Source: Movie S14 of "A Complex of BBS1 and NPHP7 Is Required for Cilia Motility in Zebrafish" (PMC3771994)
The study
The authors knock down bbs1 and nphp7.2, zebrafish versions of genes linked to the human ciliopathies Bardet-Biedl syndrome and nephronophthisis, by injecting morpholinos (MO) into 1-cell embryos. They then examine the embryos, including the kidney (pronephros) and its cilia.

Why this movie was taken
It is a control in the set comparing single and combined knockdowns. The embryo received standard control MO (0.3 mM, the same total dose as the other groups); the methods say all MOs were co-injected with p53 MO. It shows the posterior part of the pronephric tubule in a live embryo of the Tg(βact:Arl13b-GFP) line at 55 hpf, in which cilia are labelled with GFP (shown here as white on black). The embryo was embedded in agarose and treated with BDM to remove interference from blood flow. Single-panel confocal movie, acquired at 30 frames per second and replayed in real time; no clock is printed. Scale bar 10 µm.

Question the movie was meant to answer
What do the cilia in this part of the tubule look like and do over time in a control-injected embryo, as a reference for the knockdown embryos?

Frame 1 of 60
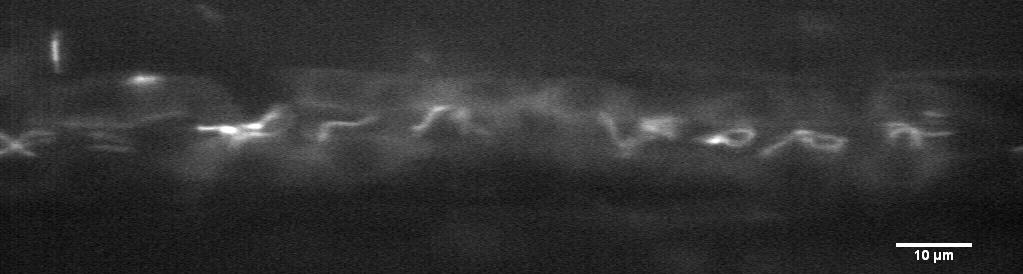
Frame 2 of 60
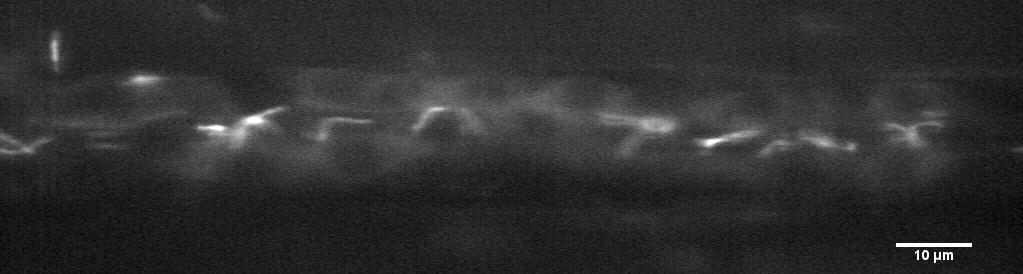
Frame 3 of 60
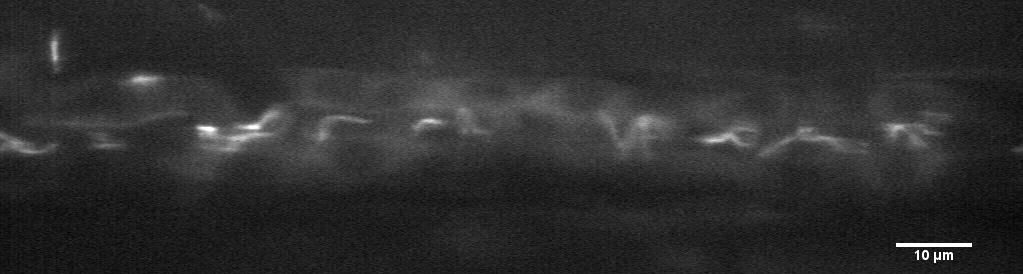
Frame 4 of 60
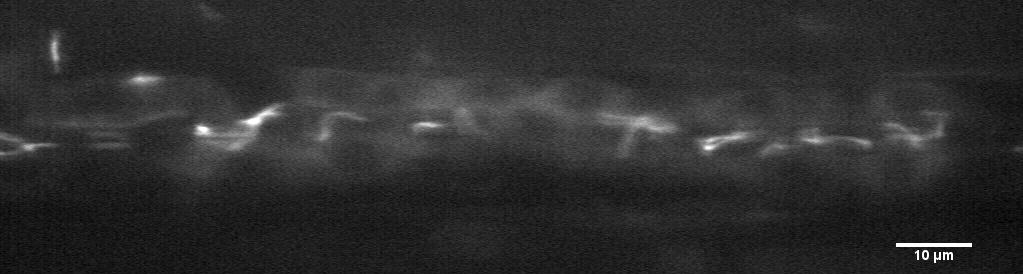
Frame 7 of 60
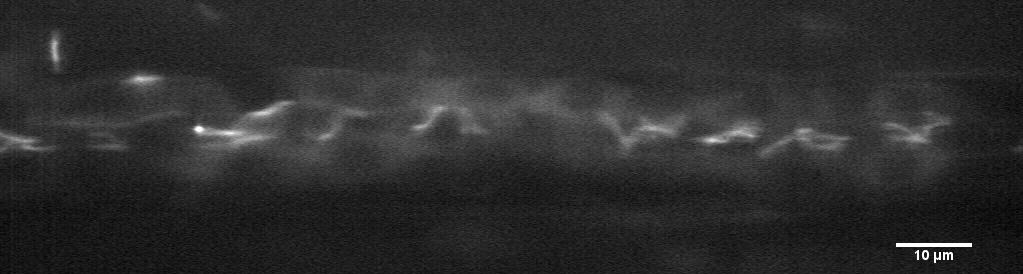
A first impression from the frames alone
The steadiest ends of at least five cilia lie on the same side, suggesting aligned, tilted cilia. Seen: in each of these cilia the end that holds its place is the one toward the cluster end of the tubule, while the part that swings lies on the far side. The notes treat anchored bases one at a time and do not draw out the common direction. Inference: if fixed ends are bases, all these cilia lean the same way along the lumen, as expected from planar cell polarity or from flow aligning them toward the cloaca. The embryo's head-tail direction is not marked, so whether this is downstream cannot be read here. This could be a useful control measure beyond motility, since polarity could be altered in the knockdowns even where cilia still beat.

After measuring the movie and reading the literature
Most readable kidney-tubule cilia share one anchored side
In one control fish embryo, all five beating structures named by the first reader, and 8 of 11 measured in all, stay stiller at their left end than at their right, the ordinary arrangement expected where cilia drive fluid one way along the kidney tubule.

A motile cilium is rooted at its base and swings at its tip, so an end that stays still is a fair guess at the root. Nothing here can prove it: basal bodies are not labelled, S14 carries no head-tail mark, and there is no flow-free or polarity-mutant control. I followed the height of the bright ridge in each image column over 60 frames of a stable movie.

What was seen. All 5 of 5 structures named by the first reader are steadier on the left: 0.7 to 1.1 px there, near the 0.0-0.7 px of a static blob, against 3.4 to 8.5 px on the right. Extending the test to every moving structure gives 8 of 11 steadier on the left at all thresholds. Two read the other way, the lower limb of the V group and a structure cut by the image edge, and a faint pair changes sign. I think overlap and cropping explain these, but that is inference. The bright cluster contains several cilia and is weak evidence for any single one. The proposed variance map would have misled, because fixed ends flicker in brightness.

In another posterior control, S2, 3 of 4 structures within the field agree; the fourth is a moving bright blob, steadier on its right. In the low-dose nphp7.2 morphant S19, 5 of 6 agree and one cilium is reversed. Three other movies gave no usable count. The claim therefore covers the readable cilia of three posterior tubules, not pronephric cilia in general.

The best reading is that most steady ends are bases and the shafts trail downstream. That left is the head side rests on the cloaca movie S15 and Fig. S9A, both head-left. Flow and planar polarity would produce the same picture, so the mechanism in the first reader's note is untested; the aligned anatomy is supported.

The finding is ordinary. The authors state that control cilia beat downstream toward the cloaca, and Fig. 7G shows fixed control cilia lying lengthwise, without scoring base and tip. Kidney cilia polarity defects in zebrafish kurly mutants are reported in PMC12633728, posterior tilt of motile cilia depends on vangl2 (PMC3555790), and misoriented pronephric bundles follow ttll3 knockdown (PMC11545745). What is left is a small method point: sparse cilia in such movies can be scored for direction as well as motility. The reversed S19 cilium is one of six, and controls contain doubtful cases too.

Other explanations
1. Flow or the narrow lumen aligns the shafts, rather than planar polarity. For: cilia are about 6 µm long (Fig. 7H) in a tube where fixed cilia also lie lengthwise (Fig. 7G). Against: confinement alone gives no preferred direction; flow would. Not separable in this movie; about even between polarity and flow as the main cause.
2. The steady end is a crossing point or an out-of-plane part, not a base. For: cluster and V group hold more than one cilium, and the lower V limb and blurred arch half do not fit a simple left-to-right reading. Against: five separate sites. About 15% as the explanation of most sites.
3. Selection or edge effects of the boxes. For: boxes were hand-placed, and of the 6 structures not named only 3 agree at all thresholds. Against: those 3, the flip test, and the measure does find a right-steady cilium in S19. About 10%.
4. Aliasing at 30 frames per second: can falsify beat rate and wave direction, so neither is used; it is unlikely to make one end look still at every sampled phase. About 3%.

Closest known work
Nearest opened: PMC12633728 (keyword passages), which says zebrafish kurly/cfap298 mutants show cilia polarity defects in the kidney, citing Jaffe et al. 2016. Same: kidney cilia have a normal polarity that can fail. Differs: second-hand (the 2016 paper did not come up), other gene.
PMC3555790 (opened in full): vangl2 is required for posterior tilting and positioning of zebrafish motile cilia; tissue not named as pronephros.
PMC11545745 (passages): ttll3 morphants show misoriented multiciliated-cell bundles in the pronephros.
PMC11393834 (passages): review of centriole polarity, zebrafish floor plate and Kupffer's vesicle; no pronephros hit.
PMC3771994 (source, passages).
Left as new: only a live base-end readout from Arl13b-GFP in a few cilia, a small method point.

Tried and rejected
Per-pixel SD and CV as a map of fixed ends: brightness flicker makes fixed ends look active. Mask extent per frame: clipped by neighbours. Wave direction from kymographs: apparent rates of 1.5-4 Hz in cluster, hook and arch may be aliased. S13: bundles overlap. S21: SD left/middle/right 1.5/1.0/2.5 and 1.5/1.4/3.8, too little motion, and in both the middle is steadiest. S2 blob: ridge SD 1.2-2.7 px at x 370-395 against 5.1-5.9 at x 335-360, but its peak itself moves (SD 3.7 px along x), so it is neither a clean base nor a clean tip.

